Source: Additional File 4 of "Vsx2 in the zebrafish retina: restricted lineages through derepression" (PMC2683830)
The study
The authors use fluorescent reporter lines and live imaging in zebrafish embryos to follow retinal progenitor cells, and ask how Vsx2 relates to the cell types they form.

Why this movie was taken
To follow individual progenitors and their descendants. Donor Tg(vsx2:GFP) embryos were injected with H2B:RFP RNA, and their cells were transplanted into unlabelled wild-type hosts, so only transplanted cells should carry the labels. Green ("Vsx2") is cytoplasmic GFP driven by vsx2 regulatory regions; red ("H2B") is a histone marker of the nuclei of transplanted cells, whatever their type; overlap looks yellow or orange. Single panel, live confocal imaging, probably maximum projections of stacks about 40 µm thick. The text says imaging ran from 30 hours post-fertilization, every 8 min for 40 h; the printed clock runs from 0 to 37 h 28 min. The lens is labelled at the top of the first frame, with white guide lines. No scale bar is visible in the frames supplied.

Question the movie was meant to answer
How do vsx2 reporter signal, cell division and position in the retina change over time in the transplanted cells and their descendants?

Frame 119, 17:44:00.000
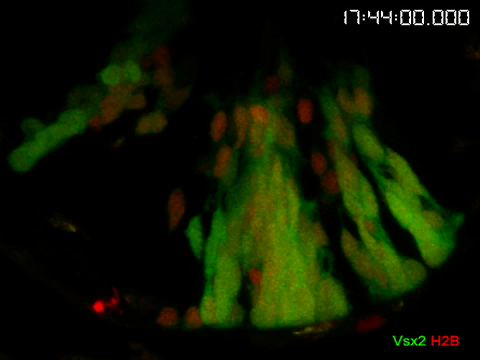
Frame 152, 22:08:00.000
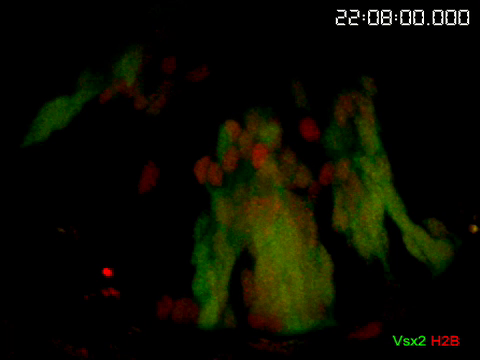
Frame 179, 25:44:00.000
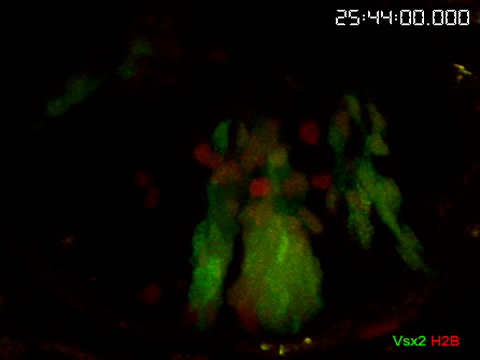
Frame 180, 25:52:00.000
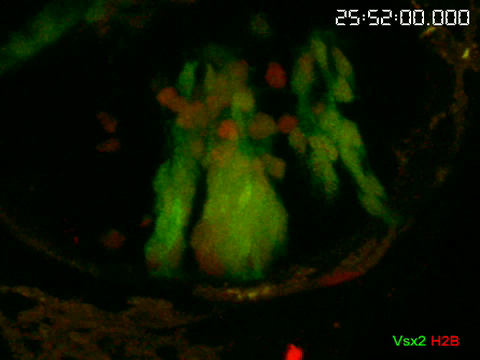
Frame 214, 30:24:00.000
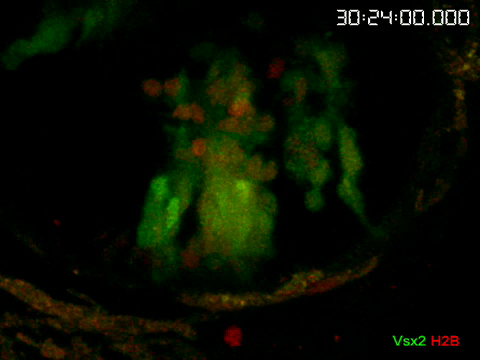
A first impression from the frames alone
A cell labelled amacrine divides inside the inner nuclear layer and may be a horizontal-cell precursor. Seen: a single isolated nucleus becomes compact by 23:52, bilobed at 24:24 and two equal bodies at 24:32, and two nuclei remain at 25:44-25:52. It is far from other donor nuclei, so overlap is less of a problem than in the columns. It had earlier moved toward the amacrine depth and then drifted partly back apically. Established: horizontal-cell precursors in zebrafish migrate among amacrine cells and divide non-apically [PMC4529032], whereas amacrine cells are normally postmitotic. Inference: the authors' fate label may be wrong, and this low-vsx2 lineage would then end as two photoreceptors, one ganglion cell and two horizontal cells. The later fates of the two nuclei are lost as they dim.

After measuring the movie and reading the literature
A cell labelled amacrine divides deep in retina
In a zebrafish eye movie, the one nucleus that the authors circled as an amacrine cell later rounds up and splits in two in the middle of the retina, which fits the known behaviour of horizontal-cell precursors, although no marker proves what it became.

What this movie cannot settle comes first: it has no cell-type marker, no z-stack, and the daughters fade before settling. The division is seen; the cell type is inferred from one cell.

Most zebrafish retinal progenitors divide at the apical surface, and amacrine cells do not divide after birth. Horizontal-cell precursors are the known exception: they sink among amacrine cells, turn back, and divide again inside the inner nuclear layer.

One transplanted progenitor divides apically at about 9 h and leaves nuclei labelled ganglion and amacrine at 16:32 (Figure 8). The sister link crosses a 2 h recording jump. The 'amacrine' nucleus then stands alone and can be followed. It drifts apically, returns basally, rounds, is bilobed at 24:24 and is two equal bodies at 24:32. Red signal stays near 10,000-11,600 units and is shared equally, as expected when one nucleus divides. The same segmentation gives one object in all 57 earlier frames of this nucleus and all 35 frames of an isolated control. No splice falls there. Against a clean record, the two bodies merge at 177-178 as the signal fades, and return at 179-180. The division lies about 40 µm from the apical surface.

So 1 of 1 nuclei circled as amacrine divides. A second nucleus, 1 of 2 circled as photoreceptor, probably divides too: it leaves the apical edge, rounds, forms a bar, and shows two bars at 27:28, about 10 µm deep. They stay distinct for only two or three frames, and it touched a neighbour earlier.

The paper reports neither. It called these nuclei differentiating partly because they were 'no longer ... dividing', and Figure 8 skips from 17:36 to 37:28. Figures 9, 14 and 15 do not show it. The main claim, that cells losing vsx2 form other types, is untouched.

A horizontal-cell precursor is the best reading, about 70%. Time (about 54 hpf), depth, wandering path and ganglion-type sister match marked precursors, and non-apical cycling cells are routine at this stage. Two measurements weaken it: the nucleus moved basally just before dividing, and the projected axis lay 25-29° from radial rather than tangential. The first reader's pooled lineage is wrong, since the photoreceptor-labelled pair has a different mother.

Other movies opened lack a nuclear label. What remains new is a corrected label for one cell, perhaps two, in a published lineage; the biology is established (PMC4529032).

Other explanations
1. Overlap or a second nucleus entering from another depth, about 3%. For: projection without z; the bodies merge again at 177-178. Against: rounding, then equal halves with conserved red; single object in 57/57 frames before.

2. Fragmentation or death, about 4%. For: daughters fade, one before the other. Against: equal bodies, no bright debris there, both present over 1 h later.

3. vsx1-type bipolar precursor, about 10%. For: it would also lose vsx2, and a near-radial axis does not count against it. Against: the vsx1 divisions described in this paper are apical; the presumed sister is a ganglion cell.

4. Amacrine-producing precursor or other uncommitted progenitor dividing away from the apical surface, about 13%. For: no marker; depth in the amacrine zone; axis. Against: the non-apical divisions in the papers I read are attributed mainly to horizontal precursors, with Müller precursors only subapically. If daughters became amacrine cells, the authors' fate label would still hold although the claim of no further division would not.

Second event: horizontal precursor, photoreceptor precursor or subapical Müller precursor are all open.

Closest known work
Nearest: PMC4529032 (opened). Same: zebrafish horizontal precursors sink among amacrine cells, then divide again within the INL; the work includes transplanted Ath5/Ptf1a cells. Different: markers and followed daughters there, none here. It cites the source paper, but the passages I read do not re-examine this movie. It also cites Godinho 2007, 'Nonapical symmetric divisions underlie horizontal cell layer formation' (not opened).

PMC9208757 (opened by passages): bidirectional migration and division at diverse INL depths, with lhx1 and ptf1a markers.

PMC5249142 (opened by passages): 11±4 (48 hpf) and 13±0 (60 hpf) non-apical Anillin-positive cells per embryo; late horizontal and photoreceptor precursors divide; subapical Müller precursors suggested.

PMC2683830 (source, opened): same nucleus, division not reported.

PMC9125163 (abstract only): avian non-apical mitoses.

What is left as new: only that one published 'presumed amacrine' nucleus divided after it was labelled, probably also one 'presumed photoreceptor', contrary to the paper's stated reason for calling them differentiating.

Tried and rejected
- Overlap or arrival of a second nucleus: made unlikely by conserved red and by 57/57 and 35/35 single-object controls.
- Splice or display artefact: large changes at 93/94 and 179/180 (shift about 54, 36 px), but the split lies in a steady stretch, 163-174.
- Normalised depth: dropped after frame 150.
- Tangential division axis as support for a horizontal cell: tested, came out against.
- Clean separation of the second event: tested, not sustained, so lowered to probable.
- Other 'Ph' nucleus (frames 192-206): too dim and overlapped.
- Gap between columns (118-178): no clear division; overlap prevents a negative claim.
- First reader's lineage of two photoreceptors, one ganglion cell and two horizontal cells: not supported; Figure 8 gives the pairs different mothers.
- Searches for cone-precursor division, photoreceptor translocation and bipolar non-apical mitosis found no matching open paper.

